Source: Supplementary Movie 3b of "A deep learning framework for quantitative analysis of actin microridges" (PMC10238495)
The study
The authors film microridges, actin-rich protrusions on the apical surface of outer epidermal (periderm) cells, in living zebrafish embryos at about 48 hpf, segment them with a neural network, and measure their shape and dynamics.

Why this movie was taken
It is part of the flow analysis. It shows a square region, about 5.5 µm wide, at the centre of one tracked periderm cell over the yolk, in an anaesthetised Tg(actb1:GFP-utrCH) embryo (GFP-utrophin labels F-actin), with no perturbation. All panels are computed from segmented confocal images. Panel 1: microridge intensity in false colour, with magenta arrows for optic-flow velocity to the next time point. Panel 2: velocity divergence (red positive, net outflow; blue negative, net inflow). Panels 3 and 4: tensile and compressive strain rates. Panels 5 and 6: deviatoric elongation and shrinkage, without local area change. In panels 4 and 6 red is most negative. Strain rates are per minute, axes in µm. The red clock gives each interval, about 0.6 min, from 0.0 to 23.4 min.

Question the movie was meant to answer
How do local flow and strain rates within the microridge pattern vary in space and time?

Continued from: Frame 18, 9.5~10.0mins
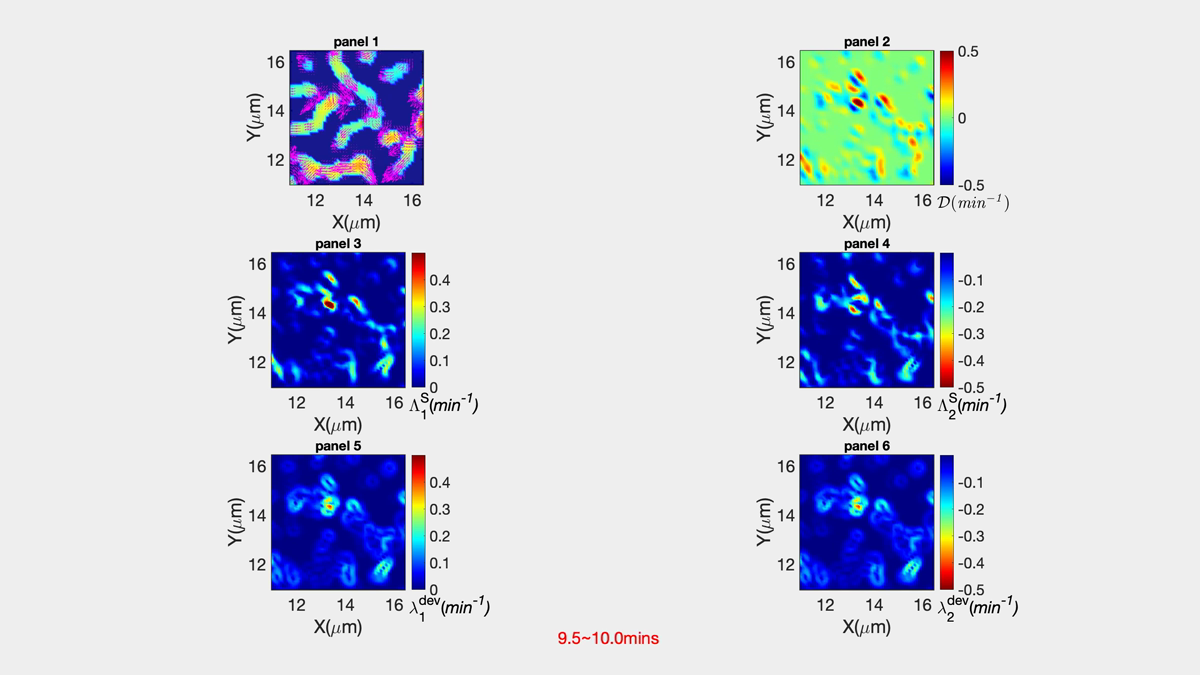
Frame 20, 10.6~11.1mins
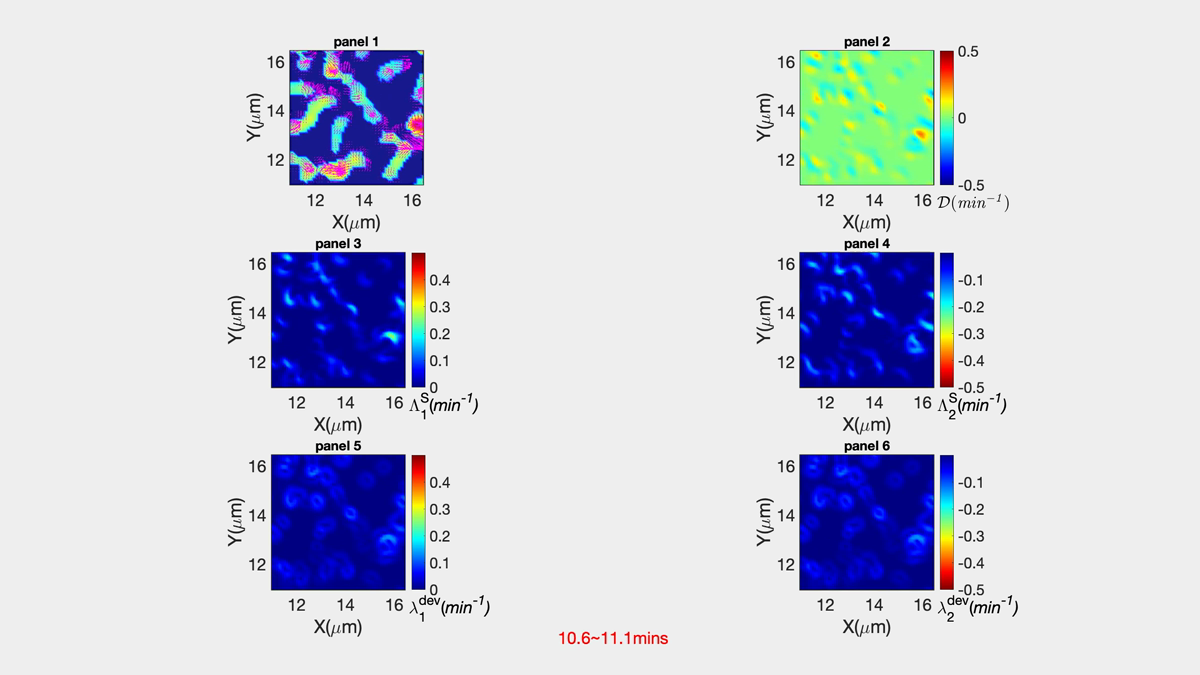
The periderm cell's apex relaxes into a widespread lull, the first comparable one since 2.2~2.8 min, so lulls are irregular. Strain fell in two steps: at 10.0~10.6 min, compression still reached about −0.4 per minute beside the upper centre; now most sites are below 0.15. Successive images match closely over the whole cell, which moved by no more than about 0.2 µm, so this is good evidence that local deformation really eased. The right edge is the main exception, with outflow near 0.3 and tension near 0.2 next to an F-actin-rich ridge.

The upper-left diagonal ridge briefly spread toward the centre, then drew back to a separate ridge, so the connection I thought might be starting did not last. The curled arm is now a separate short ridge too, while the ridge right of centre remains long and reaches the top edge. Separation alongside falling strain would fit loss of thin actin bridges as pulling eased, though segmentation may exaggerate both contact and gap.

F-actin is concentrated in the middle of the lower-left bar, now narrowed between two rich regions, despite weak strain there. Its mean signal rose by about 9%, not far above the 5% rise over all ridges, so this is redistribution along the bar more than clear net assembly.

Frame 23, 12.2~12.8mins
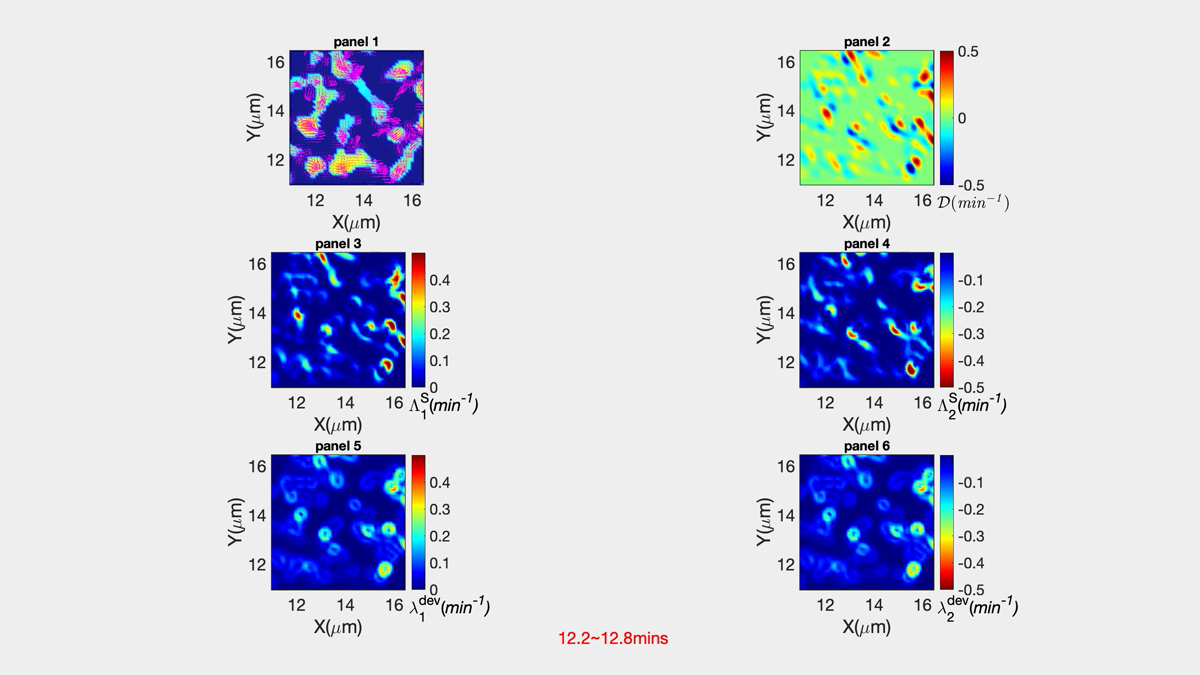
The periderm cell strains strongly here, but the alternation just before it is not reliable. At 11.7 min the ridges again switch layout over the whole cell and switch back by 12.2 min. Aligned, the 11.7 min pattern matches its neighbours at only about 0.4 but the 5.6 min arch image at 0.83, while the 11.1 and 12.2 min images match each other at 0.82. The two odd images probably belong together at another time, so the apparent strain revival at 11.1~11.7 and dip at 11.7~12.2 min cannot be read as a burst and a lull of the cortex.

Between well-matched images now, activity is greatest along the right side, where outflow and inflow near ±0.5 per minute adjoin around small separate ridges, compression reaches −0.5, and deviatoric strain of about 0.3–0.4 shows reshaping. The apex also shifts by about 0.45 µm, so displacement may add to the paired signals. Compression is strong, too, where the short ridge below the ridge right of centre has shrunk to a small clump, perhaps as actin is compacted or disassembled there.

The lower-left bar is bright again and split in two, with only modest strain, so high F-actin content does not by itself bring strong deformation.

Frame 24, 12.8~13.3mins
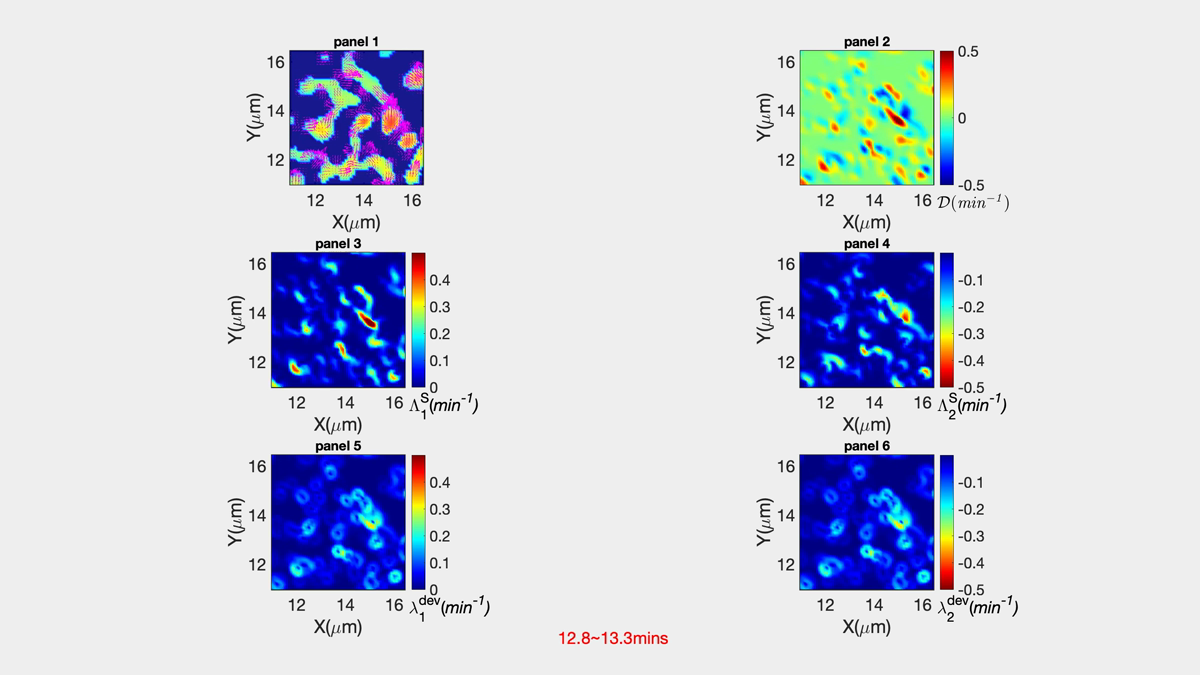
The periderm cell shifts its strongest remodelling from the right edge to a diagonal zone right of centre, where the lower end of the long ridge approaches an F-actin-rich block. Outflow and tension reach about 0.5 per minute beside inflow, and a continuous compression band, peaking near −0.45, follows the diagonal between them. Deviatoric strain near 0.3 shows reshaping too. Actin is probably being redistributed along this line, perhaps under cortical myosin pulling, although local assembly or loss could contribute.

The small compressed clump below the long ridge now appears larger and F-actin-rich, with a stalk down to the lower ridges. If it is the same clump, this favours compaction or recruitment over disassembly. Compression of about −0.35 beside outflow marks that stalk, so the link is under strain.

The upper-left ridge also looks joined and branched. Because ridges broadened and brightened across the patch at once, a focus change could exaggerate these connections; they need to persist.

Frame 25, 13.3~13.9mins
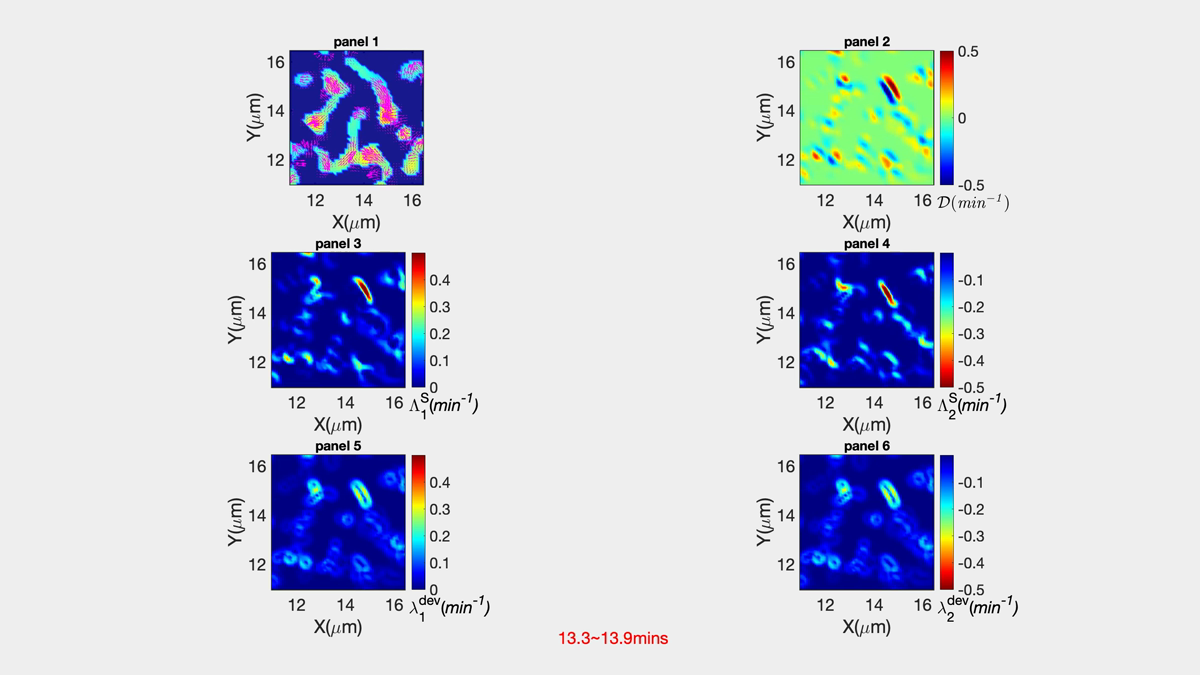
The periderm cell has fused the long ridge right of centre with the F-actin-rich block below it, and strain now concentrates along that ridge's middle. Outflow and inflow beyond about ±0.5 per minute form parallel stripes along its length, with tension on one flank, compression on the other and deviatoric strain near 0.3. Stripes aligned this way suggest a segment shifting sideways, toward the patch centre, more than shortening end to end. The whole cell's ridge pattern does move about 0.7 µm in this interval, carrying the ridge the same way, so embryo or tissue movement is a sufficient explanation for the shift and no separate cortical pull on this ridge need be invoked. Some earlier outflow–inflow pairs that I read as actin gathering may likewise have been ridges moving.

The stalk to the lower ridges has persisted, and its clump has thinned into an even, dimmer ridge, so that compaction was brief; its actin probably spread or partly disassembled. The upper-left ridge keeps its long limb but loses its side branch, with compression near −0.4 at its upper end. Strain elsewhere is mostly weaker.

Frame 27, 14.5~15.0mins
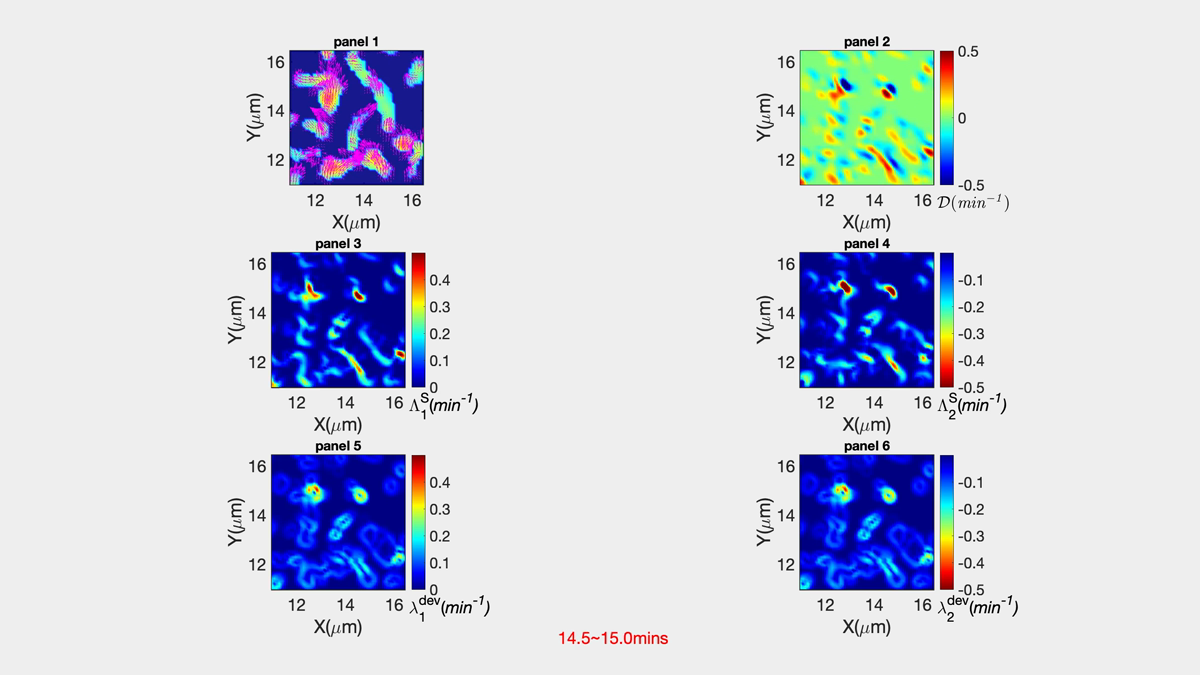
The periderm cell passes through a one-interval lull at 13.9~14.5 min, with only moderate strain at the base of the stalk and toward the lower right edge, then remodels again at several separated sites. The cell moved back by about 0.6 µm during that lull, so large shared displacement can pass with little measured strain, and flow may fail to follow it. Now the whole cell moves less than 0.1 µm, yet strain is strong, which makes local change the better explanation.

In the fused long ridge, the middle segment again strains near ±0.5 per minute, with inflow and outflow on swapped flanks although the ridge hardly shifts sideways. A redistribution of actin across its width would fit better than movement back. The ridge itself has stayed whole, which strengthens the case for a real join.

The upper-left ridge has broken, then widened into a branched, F-actin-rich patch apparently meeting its left-hand neighbour, with deviatoric strain above 0.4. The stalk now looks detached from the lower ridges after compression near −0.4 at its base. The similar order of outflow and inflow at the two upper sites remains unexplained by drift.

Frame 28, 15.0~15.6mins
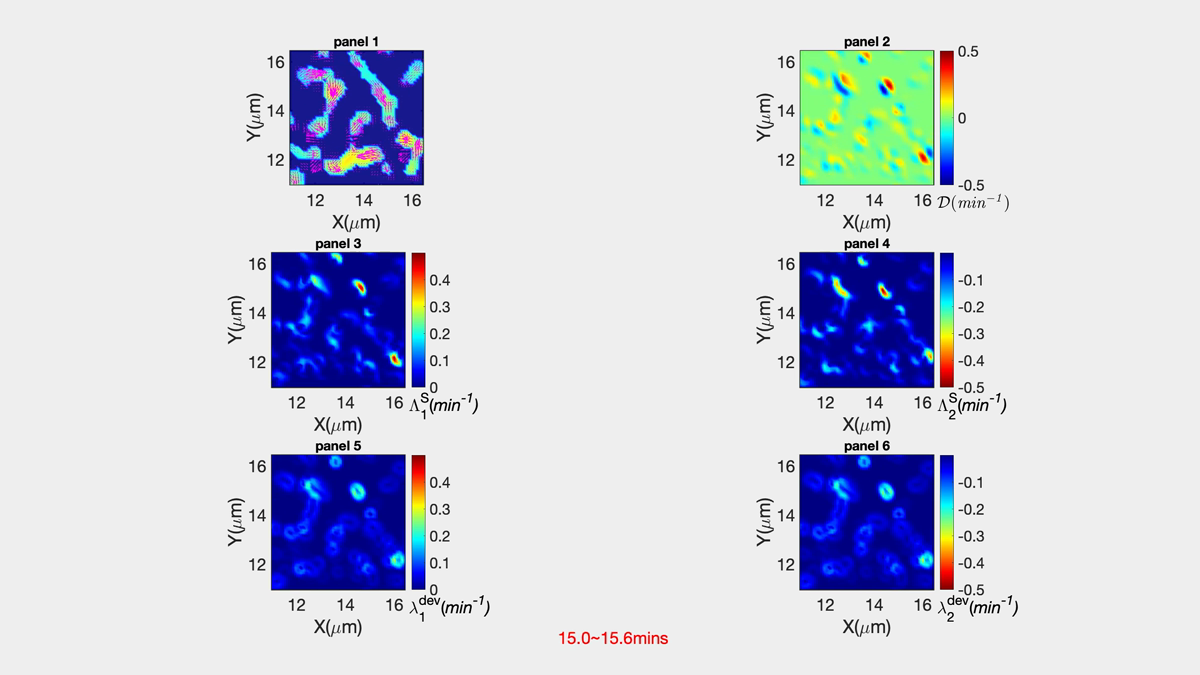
The periderm cell quietens over most of its apex, leaving three compact active sites: the upper-left ridge, the middle of the fused long ridge and the lower right edge. Compression still reaches about −0.45 per minute in the long ridge, but deviatoric strain there has fallen to about 0.2–0.25, and the lower bar has lost most of its strain while remaining rich in F-actin. High actin content alone therefore does not mark a ridge that is actively straining.

At both upper sites, outflow and inflow have swapped flanks together. In this interval the whole cell moves about 0.3 µm, in the same direction as at 13.3~13.9 min, and outflow again lies on the long ridge's trailing flank. Shared movement is thus a good explanation here, as it was then, though not for the opposite arrangement at 14.5~15.0 min, when the cell was almost still. Displacement and local actin change probably both feed these paired signals.

The upper-left patch has narrowed into a continuous hooked ridge linked to its lower limb. The long ridge is thinner but still whole, whereas the stalk remains separate from the lower bar. Because ridges thinned widely, a focus change could contribute, so the new upper-left link is provisional.

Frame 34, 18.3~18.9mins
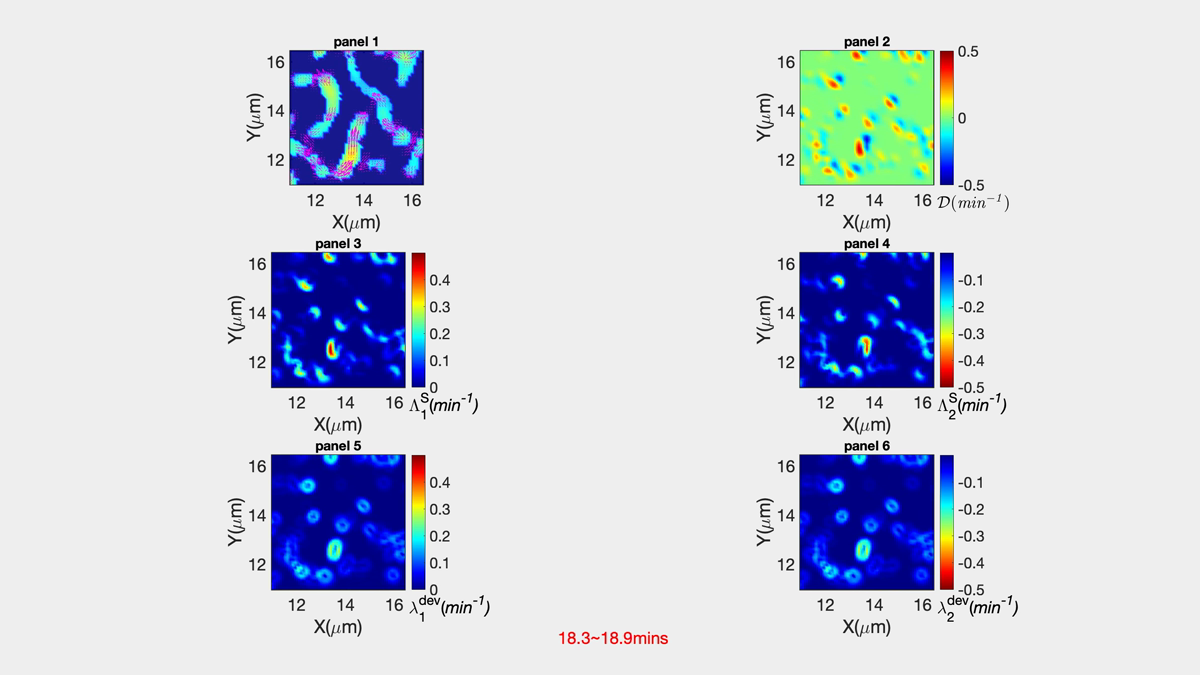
The periderm cell eases its strain at 16.7~17.2 min and is active again now at many small sites, but the steps between are not interpretable. At 17.8 min an arch with F-actin-rich limbs replaces the layout over the whole cell and is gone by 18.3 min. That image matches its neighbours at only about 0.35 after alignment, but the odd 11.7 min image at 0.82, while the 17.2 and 18.3 min images match each other at 0.82. The surge at 17.2~17.8 and near-absence of strain at 17.8~18.3 min therefore probably come from comparing images out of time order.

From 18.3 min, with successive images well matched and the cell almost still, the lower centre strains most: outflow near 0.4 per minute adjoins inflow, compression reaches about −0.4 and deviatoric strain about 0.25. There, the stalk and lower bar now form one upright, F-actin-rich ridge, while only a dim fragment remains where the bar's right end lay. The cell has probably redirected the bar's actin into this ridge, by local pulling or by turnover that favours one branch.

The long ridge now reaches the lower right edge. Outflow and inflow are ordered differently between sites, so shared movement alone cannot explain this activity.

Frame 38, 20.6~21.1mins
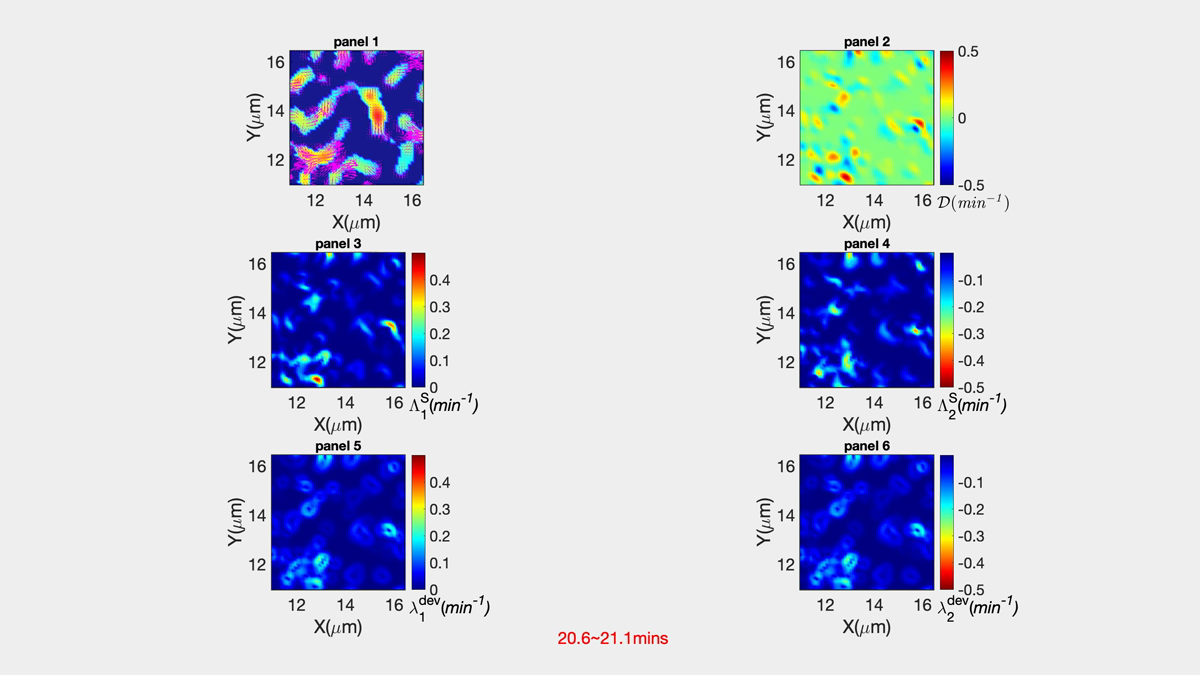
The periderm cell relaxes, and then the record jumps to a different ridge layout. From 18.9 to 20.0 min most strain is below about 0.2 per minute, except at the lower right corner late on, while the hooked and long ridges keep their form and the whole-cell pattern stays well matched. This lull is therefore credible as real easing of local deformation. By 20.0 min the upright ridge has also apparently reached the long ridge.

At 20.6 min a thin arch appears, with a thick, F-actin-rich right limb and a rich block at lower left. The whole apex changes with it: aligned, this image matches 20.0 min at only 0.44, but the odd 17.8 min image at 0.78. It probably belongs with the earlier arch images at another time, so compression near −0.5 per minute at 20.0~20.6 min should not be read as a surge that built the arch.

In this interval, outflow near 0.45 and compression near −0.35 occupy the lower-left block, with tension at the right edge too, while the arch's rich limb strains weakly. Again, abundant actin does not mean active strain.

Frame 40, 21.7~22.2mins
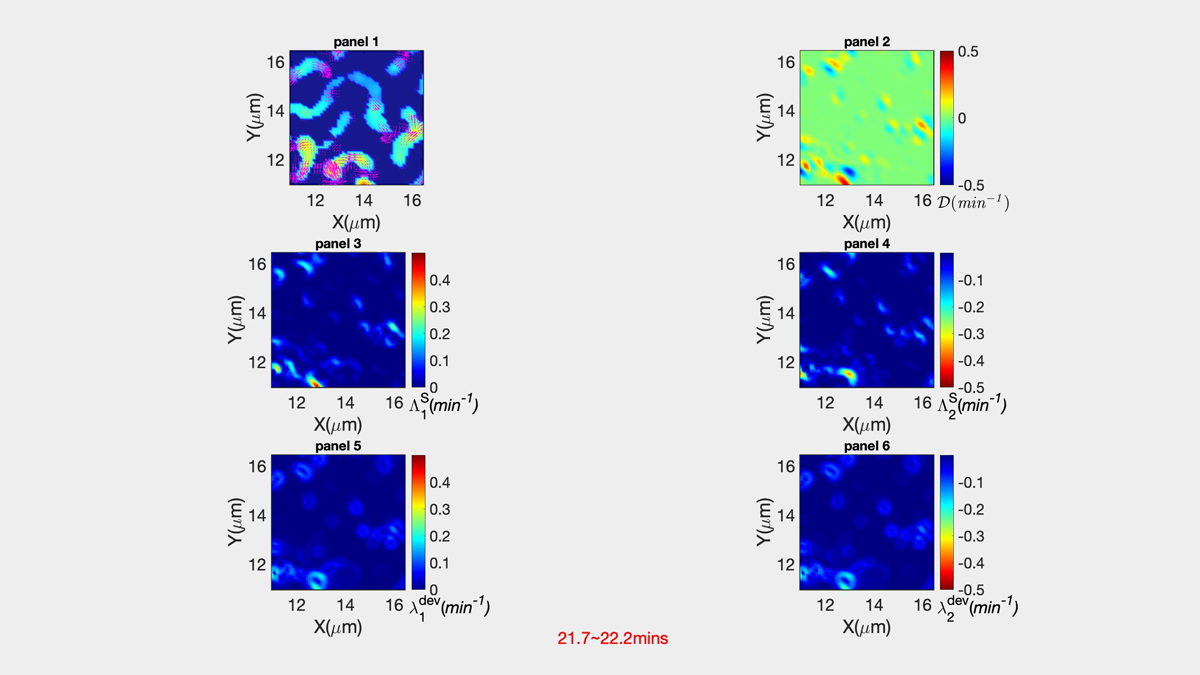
The periderm cell goes through a one-interval burst, then confines strong remodelling mainly to its lower-left ridges. At 21.1~21.7 min, compression near −0.4 to −0.5 per minute appeared at the top edge, upper left and lower left, with a weaker band along the arch's right limb; the whole apex also moved by about 0.6 µm, which may have added to that burst. Most of this has faded, but beneath the curved lower ridge, outflow and tension near 0.4 still adjoin inflow and compression near −0.35. The lower-left F-actin block has become an upright ridge, beside a curved lower ridge that was already separate at 20.6 min.

The arch has lasted three successive images, and since 20.6 min the whole-cell pattern has changed only gradually, so it is a real ridge layout rather than a focus artefact; only its place in the clock order is doubtful. Its right limb lost about half its F-actin signal by 21.1 min, against a fall of under a fifth for all ridges, while straining weakly. That suits local disassembly, with some defocus, better than actin being pulled away. The limb now nearly meets a thickened, F-actin-rich right-edge ridge, where modest compression could mark an attempted join.

